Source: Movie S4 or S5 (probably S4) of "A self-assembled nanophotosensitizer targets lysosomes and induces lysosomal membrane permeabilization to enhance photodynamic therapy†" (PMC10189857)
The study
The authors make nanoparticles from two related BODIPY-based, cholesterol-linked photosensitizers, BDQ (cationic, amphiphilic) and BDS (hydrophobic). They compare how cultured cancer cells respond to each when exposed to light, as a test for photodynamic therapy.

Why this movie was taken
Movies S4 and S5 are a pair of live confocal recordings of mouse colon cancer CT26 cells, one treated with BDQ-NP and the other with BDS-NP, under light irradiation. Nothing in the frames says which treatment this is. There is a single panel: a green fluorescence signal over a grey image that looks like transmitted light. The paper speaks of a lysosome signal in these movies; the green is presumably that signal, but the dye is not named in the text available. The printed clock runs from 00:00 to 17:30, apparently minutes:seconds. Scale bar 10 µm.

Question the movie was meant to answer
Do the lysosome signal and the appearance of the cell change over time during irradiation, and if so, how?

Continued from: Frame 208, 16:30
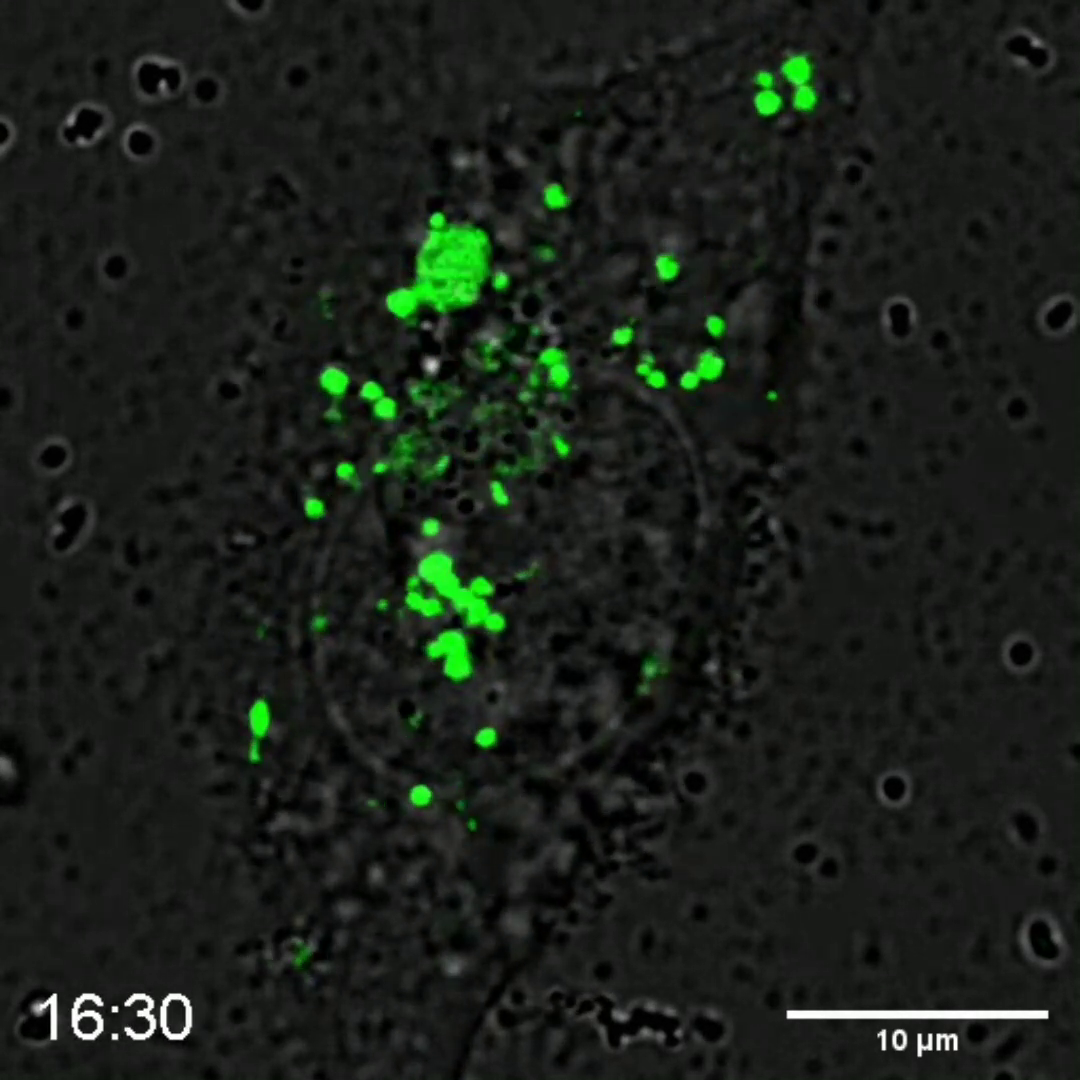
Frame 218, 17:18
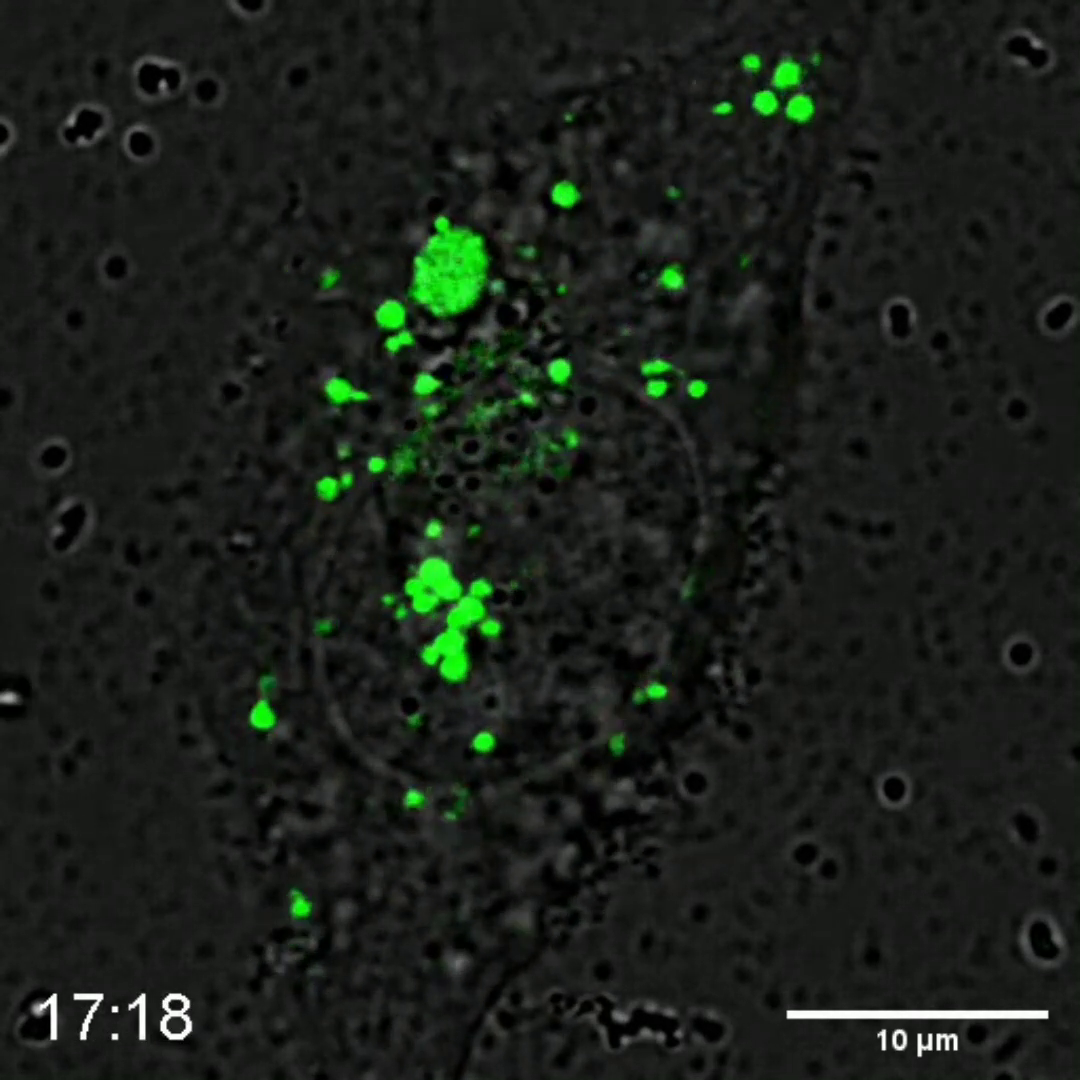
The cell is bringing its lysosomes together over the nucleus and thinning its shoulder cluster, and most still appear sealed near the end of the recording. The two groups over the nucleus meet by 17:06 and form one lobed chain, so they are probably tethered rather than fused. At the shoulder, only about three bright lysosomes remain in focus.

Transport stays bidirectional, implying ATP supply. The lateral-edge lysosome slides over 1 µm along the margin by 16:48 and back by 17:06, while the one in the lower extension brightens and moves nearly 2 µm inward.

Beside the nuclear rim, faint signal stretches along the rim, then gives way to a compact punctum by 17:06. If this is the patch I left open as leaked dye, that favours out-of-focus lysosomes. The mesh stays local, the large body keeps its size as its neighbour separates again, and no blebs form. Widespread rupture is therefore not evident, though subtle membrane damage would be invisible here.

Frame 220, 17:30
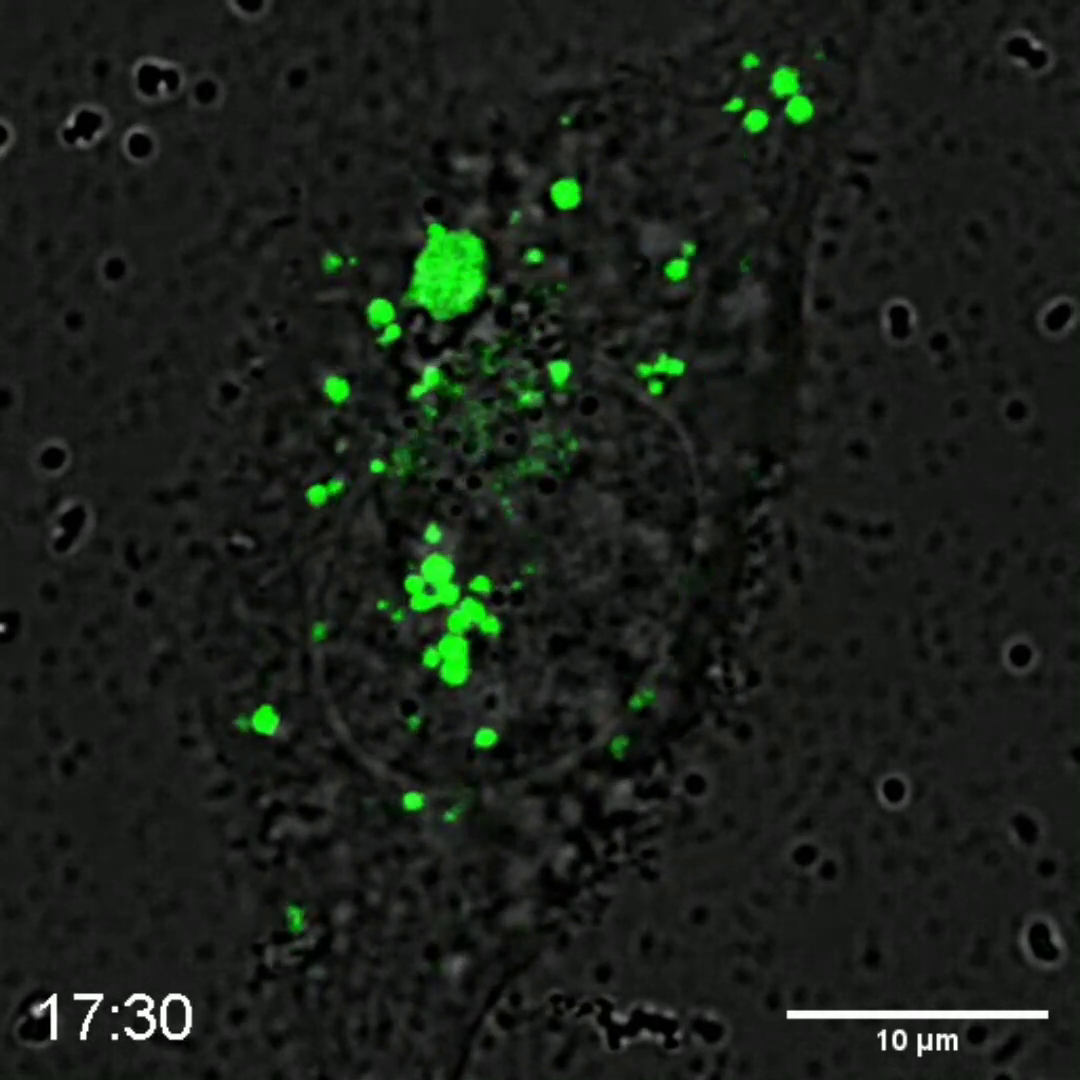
The cell ends the recording still moving and tethering its lysosomes, most of them apparently sealed. The three at the nuclear shoulder draw together into a small cluster by 17:30, while the group over the nucleus keeps its lobed shape and opens a small central gap, which supports tethering over fusion. One distal lysosome shifts almost 1 µm, and another near the large body loses its short tail by 17:24, either a retracted tubule or a small neighbour leaving. The large body keeps its size, its neighbour still clear of it.

The mesh softens again and puncta beside the nuclear rim dim; neither spreads, so defocus fits better than leakage.

Over 17.5 minutes, this cell shows constant, reversible redistribution with a punctate signal that rises to about 2.7 times its starting value, not falls, and no rounding or blebbing. Gain and retention of label, more than the absence of haze, say that most lysosomes remain able to hold it. They either resist this treatment or suffer damage too subtle or slow to see here; the frames alone cannot identify the nanoparticle.

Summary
Motors carry lysosomes along microtubules and tethers hold them in groups, while their membranes keep acid and hydrolases from the cytosol. A photosensitizer that oxidises those membranes could release the contents. In this CT26 cell that barrier appears to hold for 17.5 minutes. At 00:00 the label sits in puncta over the nucleus, at its shoulder and in the periphery, plus one dim, grainy 3 µm body, probably a swollen endolysosome. Clusters repeatedly pack and separate, for example at the shoulder by 05:00, so most members were tethered rather than fused. Single lysosomes run both ways, usually near 0.1 to 0.2 µm/s (07:42, 08:42, 10:12) and briefly near 0.45 µm/s (05:30, 11:48), implying continuing ATP supply. By 17:30 lysosomes gather in a lobed group over the nucleus and in a distal group.

Meanwhile the signal rises. Total punctate signal gains about two thirds by 02:54, slips by 05:00, then climbs to about 2.7 times its starting value by 16:30 and levels off. The large body brightens steadily to about 2.6 times, at an unchanged diameter near 3.1 µm, and faint signal accumulates between it and the nucleus.

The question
The lysosome signal changes: it redistributes constantly and becomes brighter, while staying largely punctate. The cell's appearance changes little: no rounding or blebbing appears, although the nuclear rim looks fainter at the end, probably through focus. Overt rupture or death is therefore not evident, while subtle or delayed damage cannot be excluded.

The companion recording, with the same clock, shows that the readout can register damage. There the punctate signal falls by about three quarters within 3 minutes and about 97% by the end, the cell edge bulges, and large blebs form. Its cytosol gains no visible haze as puncta vanish, so absence of haze is weak evidence here; retained and growing punctate signal is the stronger evidence. Small lysosomal dyes do fade or escape when lysosomes lose acidity or are permeabilised [PMC7254985]. The two cells presumably received the two nanoparticles, but neither movie says which. One cell per condition, differently shaped at the start, one focal plane, an unnamed dye and no dark control limit attribution to the nanoparticle or to light.

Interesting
1. The large body brightens without growing. Continued dye uptake, dequenching or changed pH could cause this; a focal shift seems less likely because the body's outline stays the same size and puncta elsewhere brighten too. Confidence in the rise is high, in its cause low. Ratiometric pH imaging, z-stacks and dark and dye-only controls would separate them.

2. Lysosomes repeatedly touch this body and leave, and it does not enlarge or brighten in steps. This could be tethering or brief "kiss-and-run" exchange, which is known between late endosomes and lysosomes [PMC5026700], or poor fusion competence. Confidence is moderate for contact, low for exchange. Two differently loaded dextrans, imaged in fast 3D with LAMP1, would show whether contents mix.

3. A faint mesh develops between the body and the nucleus, clearer at 14:00 and 17:30. It could be small or tubular endolysosomes, Golgi membranes taking up dye, or limited leakage bound to membranes. Confidence in its appearance is moderate, in its identity low. LAMP1 and Golgi markers would identify it; galectin-3 recruitment would test for damaged lysosomes.

